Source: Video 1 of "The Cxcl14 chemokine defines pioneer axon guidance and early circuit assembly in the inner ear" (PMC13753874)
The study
The authors use live confocal imaging of zebrafish embryos to study how the first neurons of the statoacoustic ganglion (SAG), called pioneers, wire the inner ear. SAG neurons lie outside the otic vesicle, the embryonic inner ear, and connect its hair cells with the brain. The lateral line ganglia and their axons develop close by.

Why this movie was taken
It is part of the basic description of SAG pioneer axons in embryos with no perturbation described. Sensory neurons and their axons carry TgBAC(neurod1:eGFP), shown in white on black; hair cells are not separately marked. Single panel, live anaesthetised embryo, about 28.5 °C. The caption gives 20 to 23 h post-fertilization, one frame about every 8 min; the printed clock (h:min:s) runs from 00:00:00 to 04:07:14. Scale bar 20 µm according to the caption. Red marks and text were added by the authors; the caption says red arrowheads mark axon growth tips.

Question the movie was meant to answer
How do the SAG pioneer axons behave over these hours, and what do their tips do?

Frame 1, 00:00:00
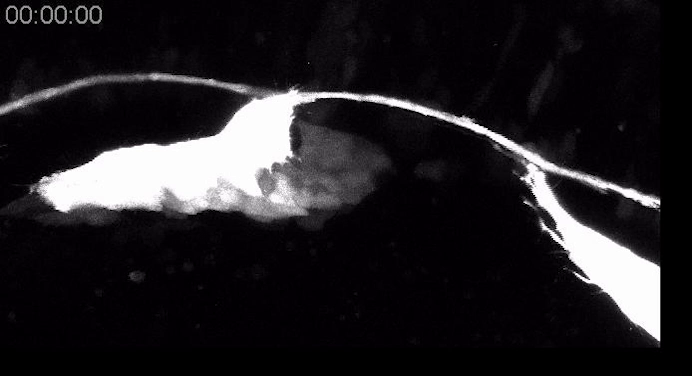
Statoacoustic ganglion neurons carry hearing and balance signals from the inner ear to the hindbrain. From other work, most of their precursors switch on neurod1 as they leave the otic epithelium, then mature into bipolar neurons, with one process reaching hair cells and the other the brain. The pioneers differ: they arise outside the otic placode, settle beside the hindbrain before otic neuroblasts delaminate, and gather those neuroblasts around them (PMC10651105). Their axons must navigate without older SAG axons to follow. Growth cones, motile actin-rich tips, sample cues and decide whether to advance, pause, turn or retract. The movie asks how these tips behave around 20 h, when the ear's first hair cells are just forming (PMC5612237).

Here the neurod1 reporter fills a dense, elongated ganglionic mass, probably the SAG pioneers with neighbouring anterior lateral line ganglion cells. Much dimmer rounded cells along its edge are probably younger otic neuroblasts that have accumulated less GFP, or deeper cells; a very faint separate group lies further posteriorly. The mass already meets a long axon bundle at one corner, probably where central axons enter a hindbrain tract. A second bright ganglion, likely the posterior lateral line ganglion, tapers onto the same bundle and bears fine, filopodia-like processes. The otic vesicle is unlabelled and probably occupies the dark space between the ganglia. No pioneer axon clearly leaves the main mass yet, though saturated signal could hide short ones.

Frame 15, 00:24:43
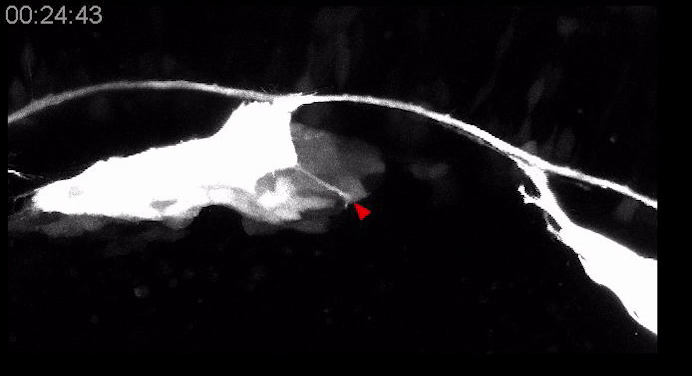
A pioneer axon has left the bright ganglionic mass, so the "no axon yet" stage in the first note ended quickly. A faint, short process is already detectable by about 8 min. It extends considerably by 16 min, then adds less by 24 min, staying thin, nearly straight and unbranched. Its arrowed tip now reaches the far edge of the dimmer neuroblasts, with no sign of retraction at this sampling.

The axon grows posteriorly, away from the hindbrain bundle. It could be a peripheral process heading toward the ear epithelium, but it could equally be running along the space between ear and hindbrain; direction alone does not say which, because neither target nor vesicle is labelled. Known growth cone mechanics would explain steady advance: actin pushes the tip forward while microtubules consolidate the shaft behind. The dim cells may serve as its substrate, but the axon could simply pass above or below them.

Fine processes at the mass's anterior end and on the presumed posterior lateral line ganglion also change between frames, showing exploratory activity elsewhere.

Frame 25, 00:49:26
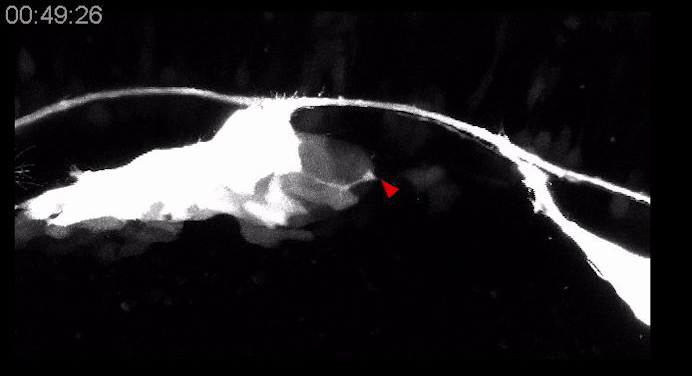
The pioneer axon is now steering rather than simply extending. By about 33 min its tip has moved posteriorly and its once straight shaft bows. Progress is small to 41 min, and by 49 min the distal shaft angles more toward the hindbrain-bundle side, ending in a broader tip with short spikes at the outer edge of the dim neuroblasts. A growth cone that slows and widens while turning is, in other systems, often sampling cues: filopodia that adhere best are stabilised and microtubules follow. The curve tracks the border between dim cell groups, which modestly favours these cells as a substrate, though overlap in depth or tissue movement could also contribute.

A second fine process crosses the upper dim cells at about 33 and 41 min but is not evident at 49 min; it probably retracted or left the imaged plane. A small spiky protrusion also appears on the mass's anterior edge, so exploration there continues.

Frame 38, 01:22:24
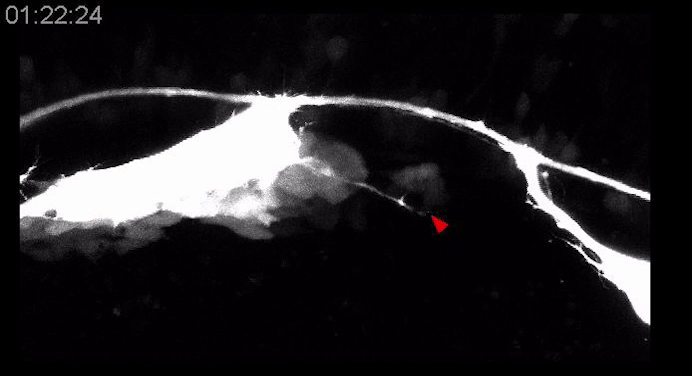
The pioneer axon has paused, then left the dim neuroblasts and crossed into unlabelled territory. Its tip holds position until about 57 min as a compact, bright knob. By 66 min it has advanced past the cells with several splayed fine protrusions, adds little to 74 min, then extends again by 82 min. This stop-and-go advance fits a growth cone that samples, commits to one protrusion and consolidates a shaft behind it. The now brighter shaft straightens, and a very thin leading process extends beyond a small spiky swelling, possibly the former growth cone.

The new course angles away from the hindbrain bundle, so the earlier turn toward it was transient. Continued growth beyond the neuroblasts shows they are not its only possible substrate; it may now follow unlabelled tissue such as the ear epithelium. It passes beside the second dim cell group, which has more than doubled its reporter signal since 49 min and whose near edge is spreading toward the ganglion. These are probably neuroblasts accumulating GFP and perhaps moving anteriorly, against the axon's direction.

Fine processes also splay from the posterior lateral line ganglion, and a short one appears on the main mass's posterior face.

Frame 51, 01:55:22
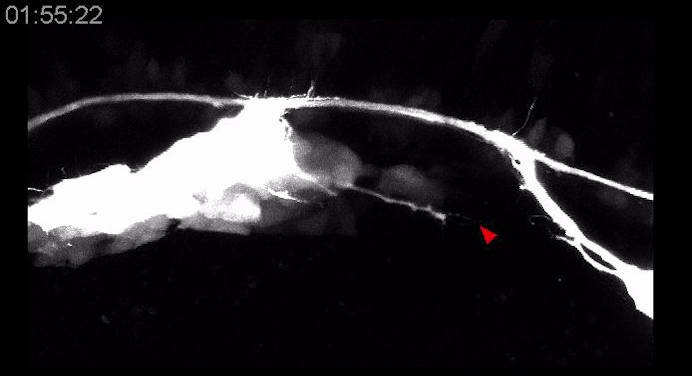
The pioneer axon keeps advancing posteriorly by sending a thin probe ahead and then building shaft behind it. By about 91 min, the earlier leading process has thickened into shaft, leaving side spikes where the swelling was, which supports that swelling being the former growth cone. At 99 min the tip splits, with one branch turning sharply along the second dim cell group. That branch is gone by 107 min, and a new fine process leads straight ahead and is longer by 115 min, while the thick shaft barely gains. Probably the growth cone tested two directions and stabilised one, with microtubules yet to invade the new probe.

A second process appears over the dim neuroblasts at about 99 min, and several run there by 115 min, angled toward the pioneer's base. They may be follower axons, though contact is unproven.

The pioneer's tip nears the presumed posterior lateral line ganglion, whose processes curl into the narrowing gap, so that ganglion or posterior ear epithelium could attract it. A cleft on the main mass's hindbrain-facing edge suggests its neurons are rearranging.

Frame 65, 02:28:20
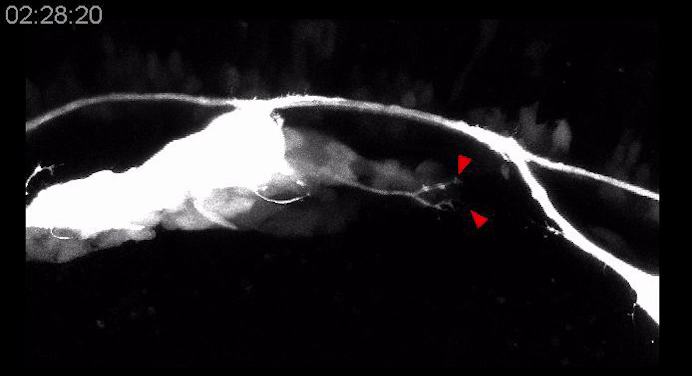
The pioneer axon has stopped gaining ground and forked, so it now explores with two tips. Its thin leading probe shortens by about 124 min while a side spike stands up just behind the tip. By 132 min that spike's position has become a branch point: one branch hooks toward the second dim cell group, and the other continues posteriorly. The hooked branch then swings posteriorly and runs beside those cells to 148 min, while its sister splays fine protrusions with little net advance.

Both branches persist for at least 16 min, unlike the earlier side branch, so my reading that one direction had been stabilised was premature. Microtubules have probably entered both, though either could still be pruned.

Along the shaft, the two dim cell groups now join: the posterior group's near edge has spread toward the ganglion until little gap remains. In other embryos, neuroblasts delaminating from posteromedial ear epithelium migrate anteriorly to the pioneers (PMC10651105), which fits this direction, though cells newly switching on neurod1 could also fill the gap.

The posterior lateral line ganglion's curled process withdraws and its side strand merges into the main bundle, weakening the idea that it was reaching for the pioneer, although short spurs remain where its axons meet the tract. Over the neuroblasts, one curved process persists and a thicker one appears by 132 min, pointing away from the hindbrain bundle, perhaps another neuron extending peripherally or an elongating cell.

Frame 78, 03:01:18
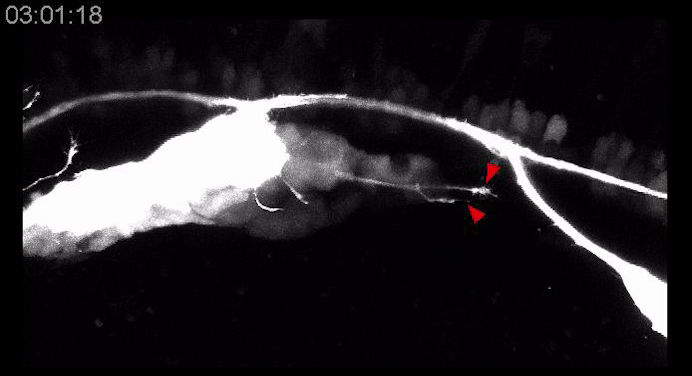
The pioneer axon is advancing again, now mainly through one of its two branches, so the stall in the last note was a pause. The hindbrain-side branch lengthens gradually to about 165 min, its tip curving toward its sister. It then splays several protrusions at 173 min and by 181 min ends in a bright, spiky growth cone on a straighter shaft. The sister keeps pace at first, shortens slightly by 173 min, then recovers a little. Both survive, running nearly parallel, so pruning is not decided. Probably the leading branch is gaining more stable microtubules and membrane, while both follow one corridor.

The leading tip approaches the posterior lateral line ganglion's axons without visible contact; a dark gap still separates them at 181 min. Fine processes on the ganglion itself have mostly withdrawn, but where its axons join the hindbrain tract a short, blunt spur grows into the gap by about 165 min and is gone by 181 min. The lateral line axons therefore still make brief outgrowths on this side, which need not be aimed at the pioneer.

Two short processes now lie over the neuroblasts, the second clearly longer, while the thicker one noted earlier is no longer distinct. Anteriorly, another axon extends steadily with a splayed growth cone, showing that outgrowth is not unique to the pioneer.

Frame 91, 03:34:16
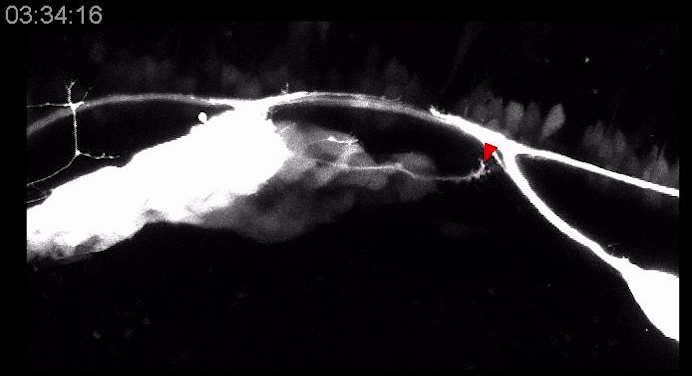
The pioneer axon has resolved its fork and turned its surviving branch toward the hindbrain tract. The leading growth cone spreads into a broad, spiky tip at about 190 min and samples both posteriorly and toward the bundle. Its posterior spike is lost by 206 min, and the tip then curves toward the junction where posterior lateral line axons join the tract. The sister branch bends up against the leader at 190 min, then shrinks to a stub by 206 min and is gone by 214 min, so it was probably retracted as microtubules and membrane supported the leader.

Near that junction, the lateral line axons put out another short spur by 198 min. Unlike the earlier ones it lasts, and from 206 min it stands as a separate strand beside the main bundle, facing the tip. A narrow gap still remains at 214 min, so contact is not shown. The turn brings the pioneer to existing axons that lead to the brain. It might follow them there, or use them as a temporary foothold; the movie does not yet say.

Both short processes over the neuroblasts disappear, while a new one forms closer to the tract. The anterior axon branches and reaches across the tract's path, though it may lie at another depth.

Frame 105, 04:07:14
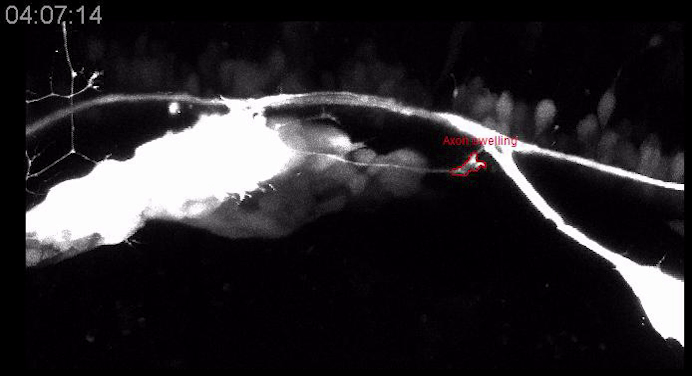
The pioneer axon has reached the lateral line axons, then stopped extending, and its growth cone has become a swelling beside them. At about 222 min a bright hooked tip meets the lateral line strand near the junction with the hindbrain tract, with no dark gap left between them. It still meets it at 231 min, when a second curled protrusion stands beside it. This is apparent contact, lasting at least two frames, although overlap at different depths cannot be excluded. By 239 min the tip has drawn back into a branched, hooked body joined to the junction by only faint signal, and at 247 min it is a continuous, irregular shape, matching the authors' "axon swelling" outline, on a straighter shaft.

Known mechanics suggest that material kept arriving while the leading edge stalled, so membrane, organelles and perhaps looped microtubules accumulated; cultured sensory neurons show pausing, enlargement and looped microtubules in response to Wnt (PMC4529215). Tension could have straightened the shaft. This could be a pause after contact, remodelling into a lasting connection, or the start of retraction. The axon has not visibly joined the tract, so a central target remains open.

Elsewhere, the anterior axon keeps elongating and branching across the tract's path, and short spikes sprout from the main mass over the neuroblasts, so the pioneer's stall is local.

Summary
Statoacoustic ganglion pioneers build their wiring through growth cones that extend, test and withdraw protrusions. In other neurons, actin drives this exploration and microtubules stabilise the chosen path. Here one pioneer leaves the neurod1 reporter-filled ganglion by about 8 min and crosses the dim, probable neuroblasts by 24 min. It bends at 33–49 min, pauses near 57 min, then enters unlabelled territory by 66 min. A thin leading process repeatedly precedes thicker shaft. A side branch at 99 min is seen in only one frame, but a fork visible by 132 min persists for over an hour. Both branches run posteriorly at 181 min; the sister is gone by 214 min, while the survivor turns toward the junction of the presumed posterior lateral line axons and hindbrain tract. A hooked tip meets the lateral line strand there at 222 and 231 min, draws back by 239 min and becomes an irregular swelling at 247 min. The final target remains unproven: this meeting could lead to the brain, or be a temporary stage. Other videos of this study, described by the authors as showing pioneer branching at 22–24.5 h and SAG–lateral line contacts coming apart at 26–33.5 h, favour a temporary contact.

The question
The movie answers this largely for one axon. The followed pioneer grows stop-and-go to the lateral line axons rather than extending smoothly, and its tip explores, branches, prunes, makes apparent contact and swells. The 49 min frame shows the bent shaft and spiky tip, 115 min the fine leading probe, 181 min two live tips, 222–231 min the tip meeting the lateral line strand, and 247 min one straight shaft ending in the marked swelling. The behaviour of this tip is clear. Its purpose is not: a projected image cannot prove membrane contact, and the frames do not show entry into the tract or reveal whether swelling precedes renewed growth, a lasting connection or retraction. One axon, sampled every 8 min, cannot show how typical this is.

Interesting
First, the two dim cell groups are separate at 0 min, but the posterior one brightens roughly tenfold and its near edge spreads toward the ganglion until the gap closes by about 124–148 min. Neuroblasts may migrate toward the ganglion, opposite to the axon's growth, or new cells may simply switch on neurod1 there. In other embryos, posteromedial neuroblasts move anteriorly and pioneers are needed for orderly migration (PMC10651105), and the authors describe later neuroblasts crawling along pioneer axons at 30–36 h. The spread is clear; guidance here is a guess. Photoconverting and tracking these cells, then laser-cutting the pioneer, would separate these.

Second, the presumed lateral line axons make repeated short spurs into the gap, at about 91–99, 132–140 and 165 min, before one at 198 min becomes a lasting strand that the pioneer's tip then meets. The early spurs argue that the outgrowth need not be a response to the pioneer; contact may instead stabilise a chance meeting, with low confidence because depth is unresolved. Two-colour, high-resolution imaging and ablating the lateral line ganglion before approach would test it.

Third, the anterior axon grows a wide, branched arbor across the tract while the pioneer prunes back to a single shaft. It may be a trigeminal sensory axon spreading in skin, at another depth. The branching is clear, the identity only moderately likely; single-neuron labelling with a skin marker would test it.

